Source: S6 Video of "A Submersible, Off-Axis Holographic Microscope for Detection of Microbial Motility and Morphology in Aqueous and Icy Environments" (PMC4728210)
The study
The authors build a portable digital holographic microscope and use it to image microorganisms in brine drained from sea ice, and in related samples, near Nuuk, Greenland. They test how temperature and added nutrients affect what is seen.

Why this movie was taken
It is part of the laboratory tests on samples brought back from the field. Brine from Malene Bay was stored in a –4°C cold room and recorded at –4°C, with no nutrients or other treatment. It holds a natural mixed community; no dye or label is used. Illumination is 405 nm laser light. Each frame is a single grey-scale panel reconstructed from a hologram, by the paper's general rule at one z plane and with the median image subtracted; whether this one shows amplitude or phase is not stated. Particles must be told apart from laser speckle noise, and the fluid in the chamber may drift passively. No clock or scale bar is visible; frame interval and pixel size are not given for this movie.

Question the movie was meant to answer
Do any objects in untreated brine at –4°C move in a way that differs from Brownian motion or passive drift, and if so, how?

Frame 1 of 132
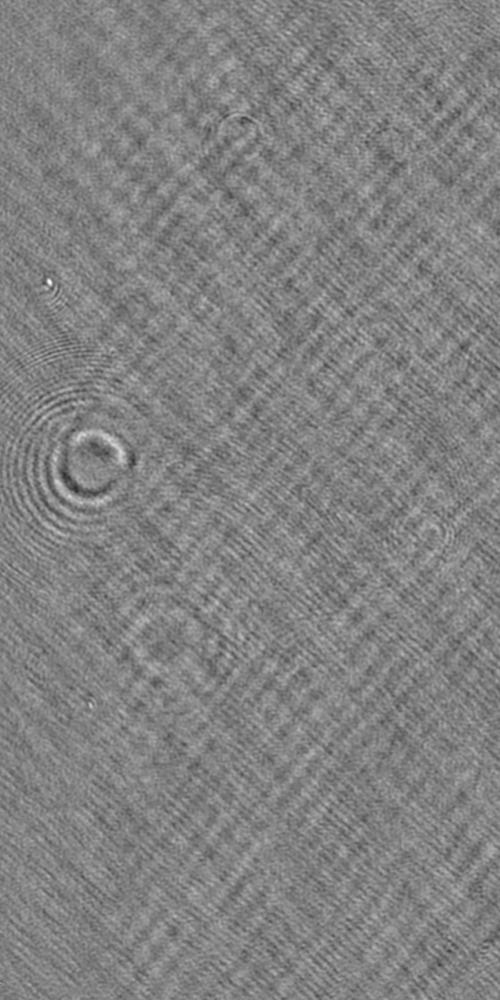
This is a natural sea-ice community living in brine, the salty liquid that stays unfrozen between ice crystals. From other work, such brines hold cold-adapted bacteria, often with diatoms and small flagellates. At –4°C the brine is viscous and enzymes and flagellar motors run slowly, yet some polar bacteria still swim below 0°C, which could let them reach nutrients released by algae. With no added nutrients, this sample probes whether any cells spend energy on swimming unprompted. A swimmer should hold a heading or turn independently of its neighbours; Brownian particles jitter without net direction, and passive drift carries everything nearby along together.

The community looks sparse. Unlabelled particles show only by how they scatter or delay the laser light. One compact bright particle near the left edge, and a fainter speck well below it, lie close to the reconstructed plane and are small enough to be microbial cells, though debris or speckle is possible. The large ringed object and several weaker ring patterns are particles at other depths, so their ring widths are not cell sizes. Because median subtraction removes anything that stays put, the visible objects probably shift during the recording, but a single frame cannot separate swimming from drift.

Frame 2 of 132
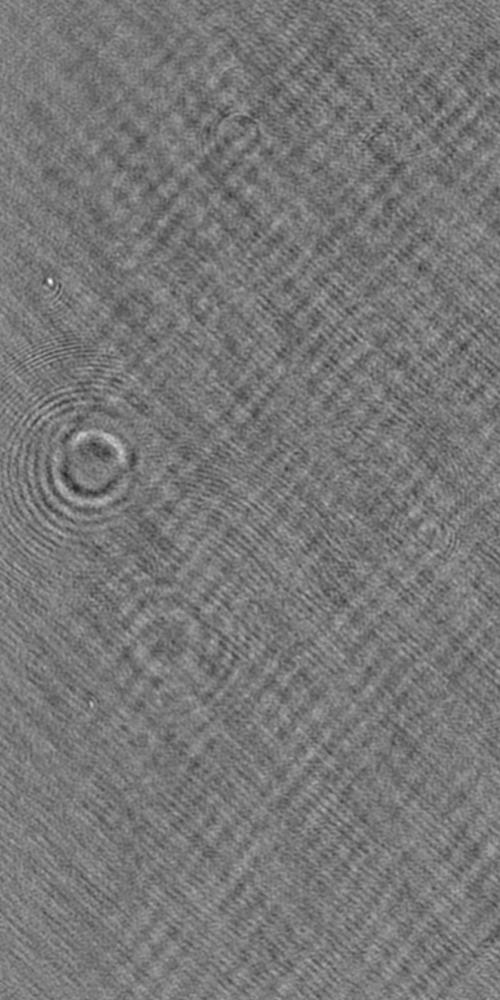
No cell visibly swims over this single interval. The compact particle near the left edge, the fainter speck below it and the large out-of-focus particle between them keep almost the same arrangement. Any displacement is slight and similar among the three, so slow shared drift would explain it at least as well as self-propulsion. The weaker out-of-focus particles also stay essentially in place, and the mottled change between them is laser speckle rather than cells arriving or leaving.

This does not show that the community is inactive. A cell at –4°C could be resting with its flagellar motors stopped, or swimming too slowly to stand out in one step, and Brownian steps in cold, viscous brine should also be small. The compact particle remains a candidate microbe, but only a longer track that departs from its neighbours' movement would point to swimming.

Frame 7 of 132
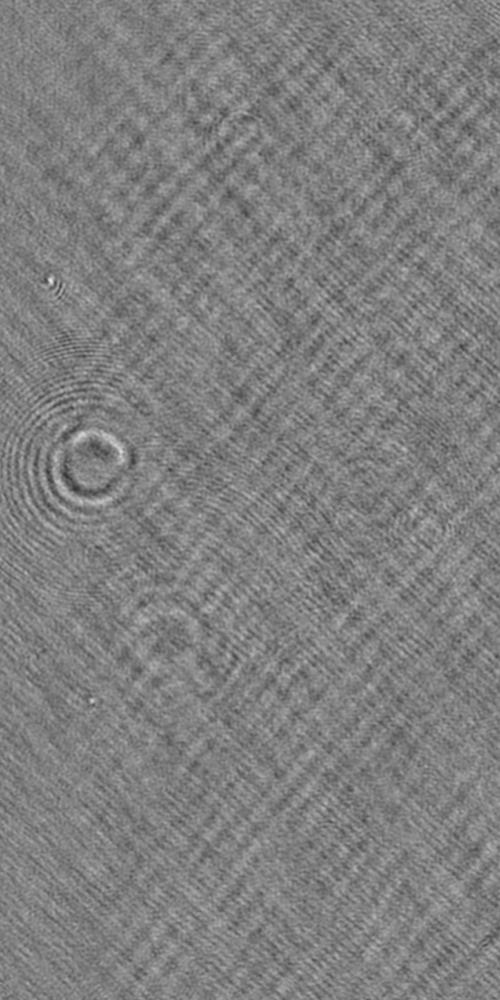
One out-of-focus particle, probably a cell, sets off on its own while the others stay passive. The weak ring in the upper right barely leaves its place up to frame 3, then heads up and outward in steps of similar size, covering about one ring width by frame 7. The compact particle, the fainter speck, the large out-of-focus particle and the ring beside it barely change position, and the mid-right ring also stays put. Shared drift would not carry one particle past its neighbours like this.

A swimming cell driven by flagella is the likeliest source, because Brownian steps would not line up in one direction. Fluid moving faster at that depth remains possible, since this particle lies outside the reconstructed plane and its ring is close to the speckle level. The late start could be a pause before a run, but too few images precede it to say. One image here is an exact repeat, so its lack of movement is not a stop. The compact particle looks dimmer, probably from a small shift in depth or speckle interference, and shows no sideways swimming.

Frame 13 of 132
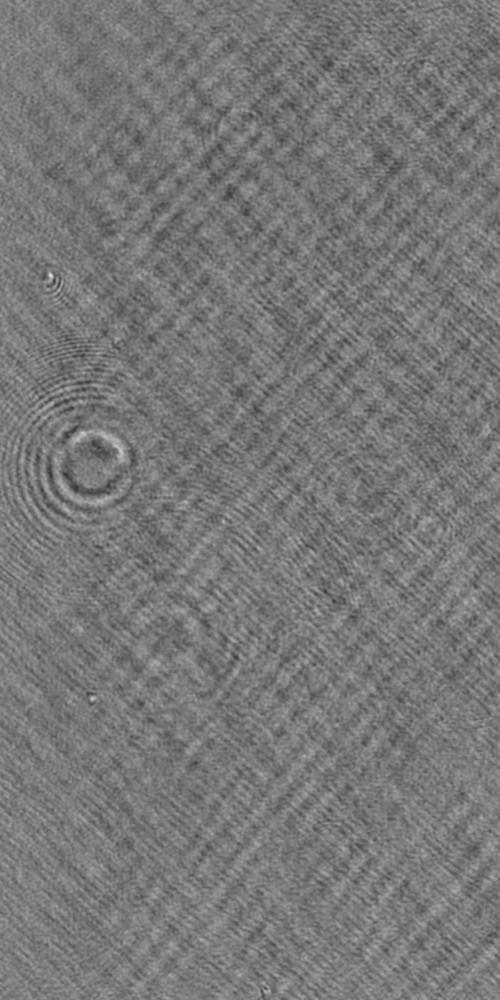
At least one particle keeps moving in a way its neighbours do not, the strongest hint so far of a swimming cell in this untreated brine. The faint ring in the upper right continues up and slightly outward in every image, covering nearly two of its own widths, while the ring beside it, the large out-of-focus particle and the compact particle stay almost in place. A sustained heading at an even pace is hard to get from Brownian jitter, and whole-chamber drift would carry the others too. A cold-adapted cell driving its flagella would fit, although flow confined to another depth remains possible and the ring is close to speckle level.

A small, sharp particle has also just entered at the bottom edge, apparently moving inward. It is probably near the reconstructed plane and could be a second swimmer, but its track is too short to judge. The mid-right ring hardly moves.

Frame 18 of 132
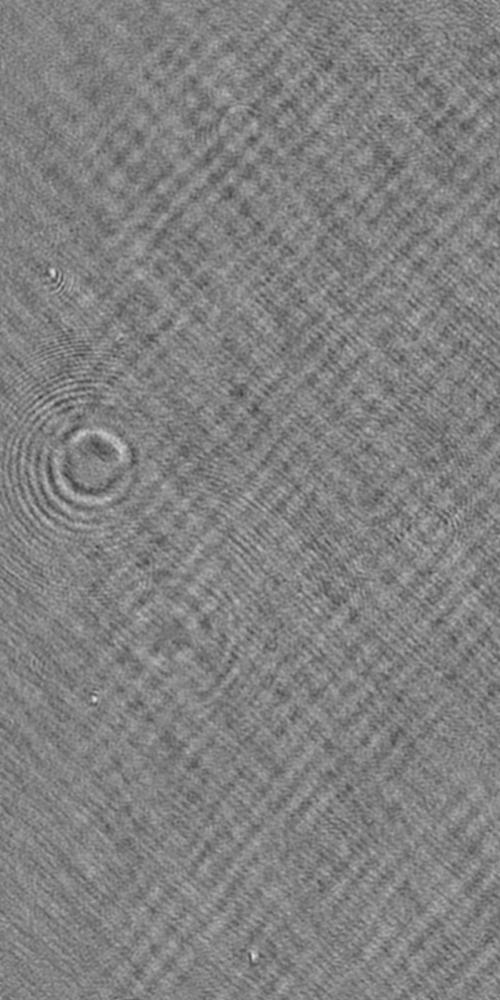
Two particles now behave like swimming cells in untreated brine at –4°C. The one that entered at the bottom edge advances inward in every new image at a fairly even pace, about 1% of the field's long side each time, on a nearly straight path leaning toward the left, with no reversal; one image is an exact repeat, so it is not a stop. The fainter speck, similarly sharp and so probably at a similar depth, barely moves, which argues against shared drift. The large out-of-focus particle also holds its place, while the compact particle shifts only slightly.

At this scale, drag stops a cell almost at once when thrust ends, so such steady progress would need continuous propulsion, probably by flagella. Whether this is a bacterium or a small eukaryotic flagellate cannot be told, and a local current near the edge is still possible.

The faint upper-right ring is hard to see against the speckle but keeps going at nearly the same pace, its heading turning from up-and-outward to almost straight toward the upper edge. Its ring stays the same width, so it holds its depth. It is probably a second swimmer, outside the reconstructed plane.

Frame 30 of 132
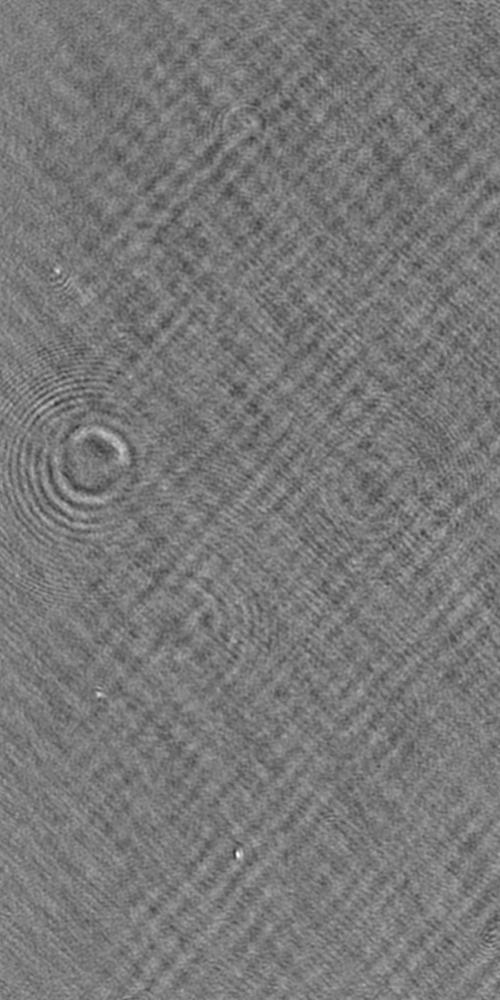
The cell that entered at the bottom edge is still propelling itself, and the evidence for swimming is now stronger. It continues inward with its leftward lean reduced to roughly half, and it moves in every new image; its one apparent halt is an exactly repeated image. Meanwhile the compact particle, the fainter speck and the upper ring creep slightly rightward, probably in a slow shared drift. The cell's sideways lean is to the left, against that drift, and its advance is many times larger, so carriage by local edge flow is less likely now that it is well inside the field.

Such a straight run suggests steady flagellar thrust without frequent reorientation, though cell type remains unknown. Its fairly constant sharpness suggests it stays near one depth.

The faint upper-right particle, the other probable swimmer, keeps an even pace and leaves across the upper edge soon after frame 21. The broad, faint ring below the large out-of-focus particle changes its fringes toward the right, which could be movement or a second particle's overlapping pattern. Another broad ring emerges at mid-right, probably a particle changing depth or position.

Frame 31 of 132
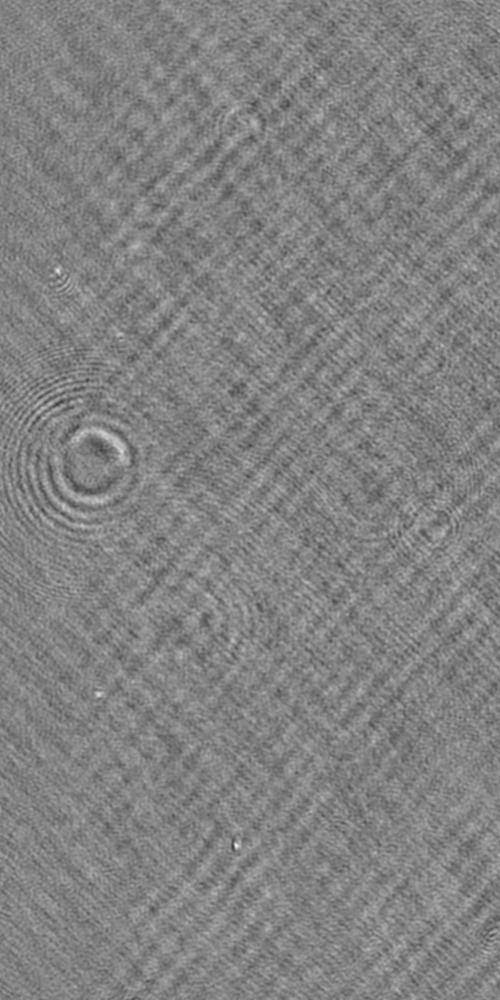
The cell from the bottom edge is still swimming. In this single interval it takes another clear step inward with the same slight leftward lean, at about its earlier average pace, while the compact particle, the fainter speck and the large out-of-focus particle hardly move. An even step on an unchanged heading fits continuous flagellar thrust, with no stop or reorientation, rather than a Brownian jump, which would have no preferred direction.

A small ringed particle now stands out at mid-right, beside the broader ring noted last time. It appears within one frame with no visible path leading to it, so it cannot be counted as a swimmer. It was probably already there and hidden by speckle, perhaps the mid-right ring of the earlier frames, though a rapid change in depth is possible. The broad ring below the large out-of-focus particle shows no clear advance, so nothing here marks it as another swimmer.

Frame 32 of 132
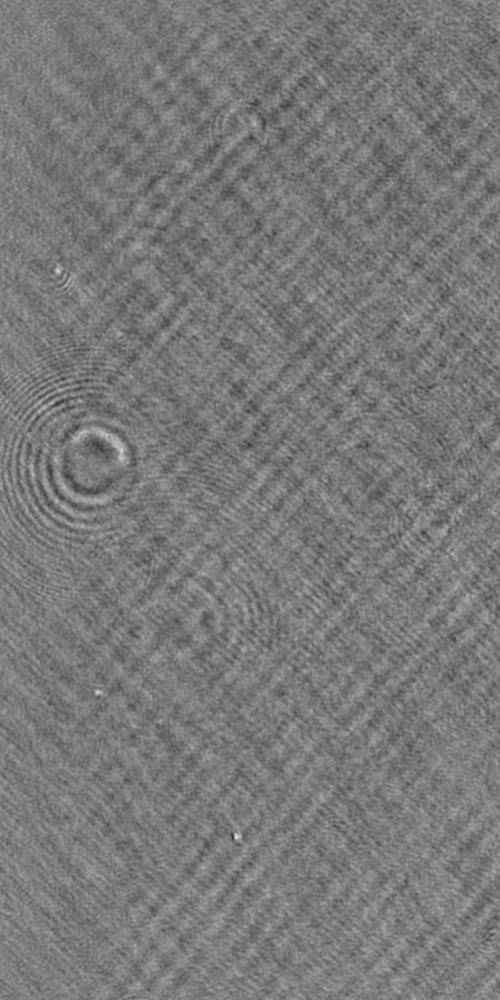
The cell from the bottom edge keeps swimming, taking another distinct step inward while the compact particle, the fainter speck and the large out-of-focus particle stay essentially in place. This step is almost straight inward, without a clear leftward lean. One interval is too short to call that a turn: rotational Brownian motion can wobble a small swimmer's heading, and the bright spot's changing shape adds uncertainty to its position. Net progress continues without a pause, so its flagella, if they are the motor, are probably still providing thrust at –4°C.

The small mid-right ring has faded almost back into speckle without leaving a path. Its sudden appearance last time is therefore better read as fluctuating visibility than as a rapid change in depth. The upper ring and the broad ring below the large out-of-focus particle show no convincing travel, so this interval adds no further swimmer.

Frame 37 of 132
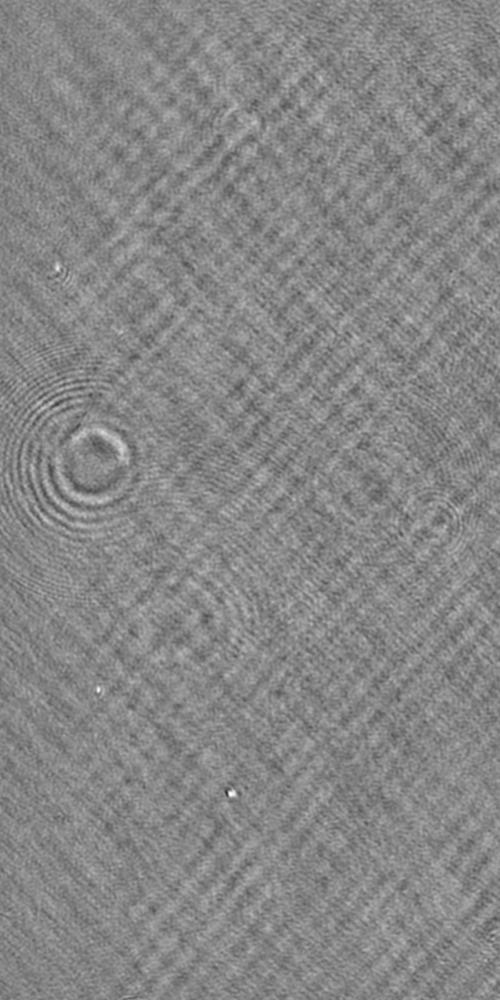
The cell from the bottom edge is still swimming steadily at –4°C. It moves inward in every frame by nearly equal steps, without pausing or reversing. The leftward lean returns over the interval, so the straighter step seen last time was probably heading wobble or position error rather than a turn. The compact particle, the fainter speck and the large out-of-focus particle stay nearly fixed, so Brownian motion or shared drift still cannot easily account for this run. It suggests continuous thrust, probably flagellar, with no deliberate reorientation, although the type of cell remains unknown.

The small mid-right ring is visible again and stays in one place, which supports a particle that speckle intermittently hides. A faint speck that flickers in and out between the compact and large particles shows no clear displacement over these frames. The broad ring below the large particle does not continue rightward and, if anything, slips back, so it is not behaving as another swimmer.

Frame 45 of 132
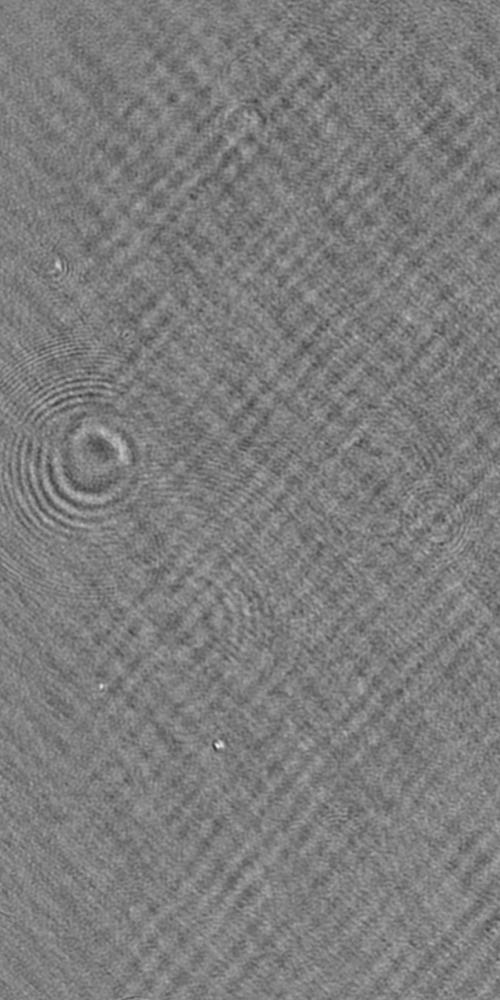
The cell from the bottom edge is still swimming, and its independence from the fluid is clearer. It moves inward in every new image, leaning left, while the compact particle and fainter speck creep slightly right and inward together, as slow shared drift would carry them. Drift could add a little to its advance but cannot supply its pace or sideways direction. Two images here are exact repeats, which only look like halts; the real steps are fairly even, with a mean about 10% below that soon after entry. Thrust may be slightly weaker or the heading may have tilted in depth, but the cell stays sharp and does not stop.

The flickering speck between the compact and large particles is now a small ring creeping rightward, so it is probably a real, passively drifting particle. The large particle's inner ring changes shape, perhaps from rotation or a small depth shift, though subtracting a median image would also alter an object this nearly still. The broad ring below it shows no clear travel of its own.

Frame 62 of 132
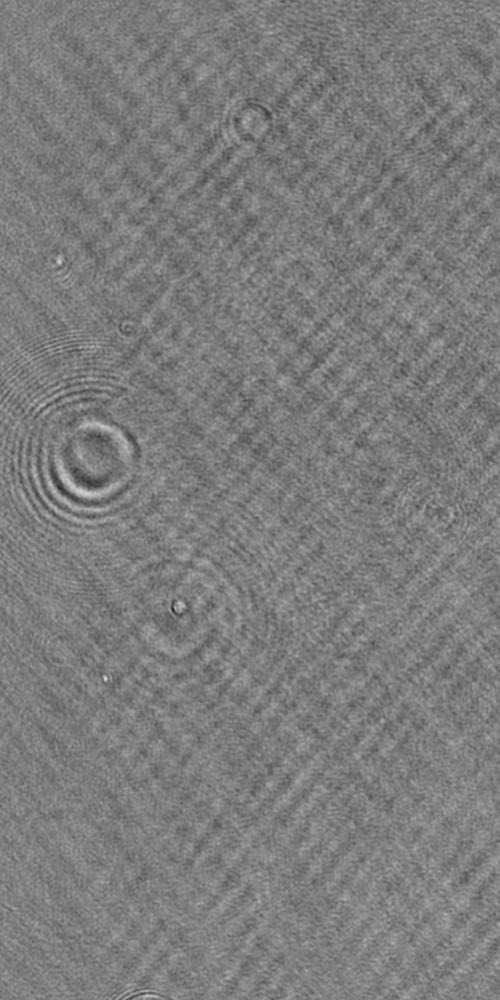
The cell from the bottom edge keeps swimming inward and leftward, while the fainter speck creeps only slightly inward and rightward. The swimmer's advance is more than ten times larger, so shared drift remains a minor contribution. It moves in every new image, and its mean pace is somewhat higher than over the preceding frames; the apparent slowings are exactly repeated images. Thrust is therefore being sustained, with no stop or reversal. The cell's image becomes rounder with a dark rim, probably from a small depth change or altered orientation.

The swimmer now overlaps the centre of the broad ring below the large particle. That ring stays nearly fixed as the cell crosses it, so this is probably overlap between depths, not contact or attraction, and the ring still shows no swimming.

A ringed particle is emerging slowly at the bottom edge, at a pace drift could explain.

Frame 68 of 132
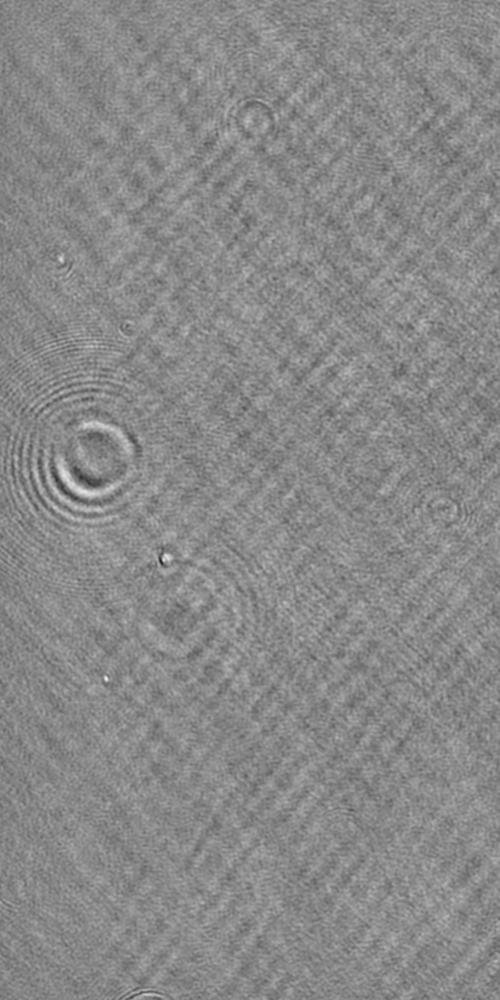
The cell from the bottom edge is still swimming. Its apparent slow start is an exactly repeated image, and its mean pace per new image matches that of the preceding frames. Its path keeps its clear leftward tilt, while the compact particle and upper ring creep slightly right, so shared drift cannot supply that tilt. A sustained, tilted run without a stop fits continuous, probably flagellar, propulsion rather than an abrupt tumble. Its bright and dark sides also change, perhaps because the body rolls or shifts slightly in depth.

The cell has left the broad ring's centre while the ring stays behind, supporting chance overlap between depths. The mid-right ring becomes clearer but only edges rightward, as a drifting particle would. The ringed particle at the bottom edge hardly advances, so no further swimmer is evident.

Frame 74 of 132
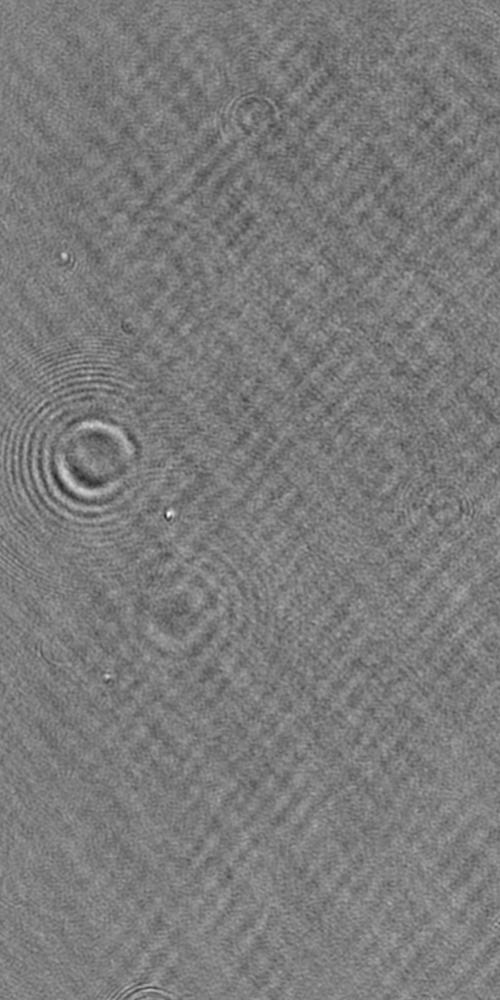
The cell from the bottom edge is still swimming at –4°C, but its heading has changed: the leftward tilt fades at the start, and the cell then advances inward with a slight rightward lean. The compact particle and fainter speck also creep right and inward, so drift could supply much of this small rightward component. Drift cannot supply the cell's inward advance, which is many times larger than theirs. The leftward tilt therefore does not persist, which weakens constant one-sided thrust as its cause. Rotational Brownian motion, or a wobbling or shallow helical swimming path, fits better.

The cell keeps nearly even steps; the one short stretch contains an exactly repeated image, and no reversal or abrupt tumble appears. Its image becomes more compact, probably as it returns toward the reconstructed plane, though body orientation could contribute.

The upper ring and the ringed particle at the bottom edge creep inward slowly enough for drift to explain, so no further swimmer is convincing.

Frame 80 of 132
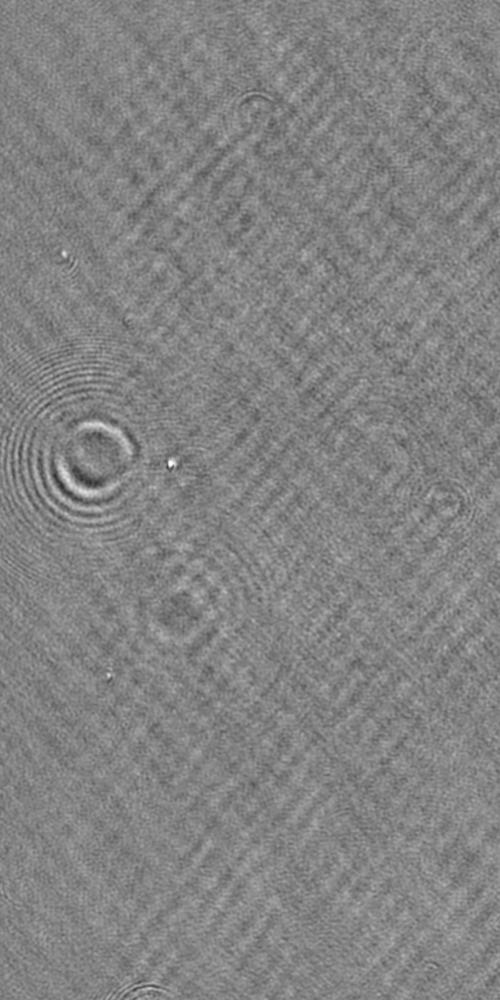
The cell that entered at the bottom edge is still swimming at –4°C and has now crossed the middle of the field, continuing away from that edge on an almost straight line. Its slight rightward lean is about as large as the rightward creep of the fainter speck and upper ring, so shared drift could account for it. Those particles advance only a small fraction as far, so the cell's forward progress still points to sustained, probably flagellar, thrust.

The cell moves in nearly equal steps from one new image to the next. The one stretch in which it covers only half the expected distance contains an exactly repeated image, so it is not a pause.

The cell passes beside the large out-of-focus particle without visibly bending toward or away from it, giving no sign of attraction or contact. No other particle in this interval shows comparable independent motion.

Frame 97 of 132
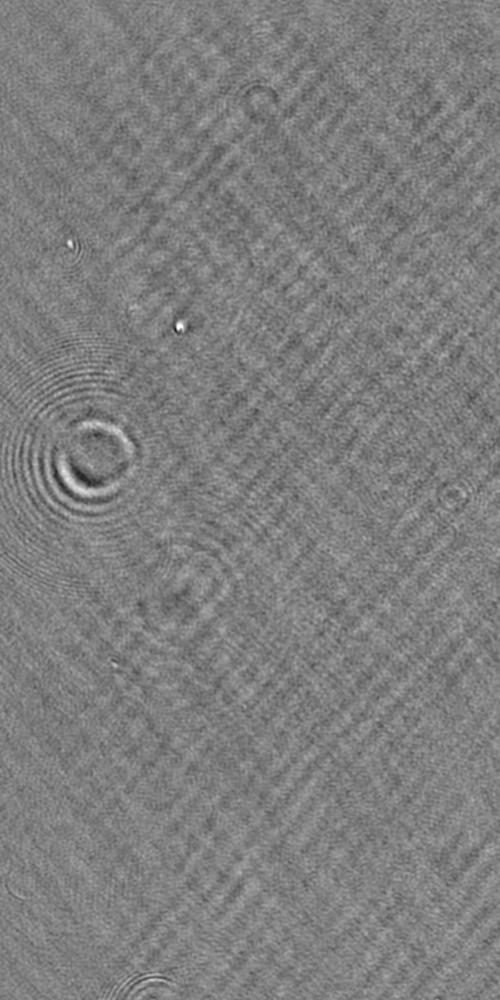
The cell that entered from the bottom edge is still swimming at –4°C. It has passed the large out-of-focus particle and pulled clear of it, without stopping or turning back. Several other particles, including the compact particle, the fainter speck and the upper ring, creep the same way with a slight rightward shift, as passengers in a slow shared drift would. The cell goes more than ten times as far, so most of its advance still needs its own thrust, probably flagellar.

Its heading weaves slightly: rightward faster than the drift at first, then faintly leftward, ending almost straight. Rotational Brownian wobble or a shallow helical path could produce this. Its pace is nearly even from one new image to the next; three exactly repeated images make it look uneven.

The large particle barely joins the drift and may be attached to a chamber surface or sit in slower fluid. My earlier use of its stillness as evidence against drift was therefore weak; the freely drifting particles are the better reference. No further swimmer appears.

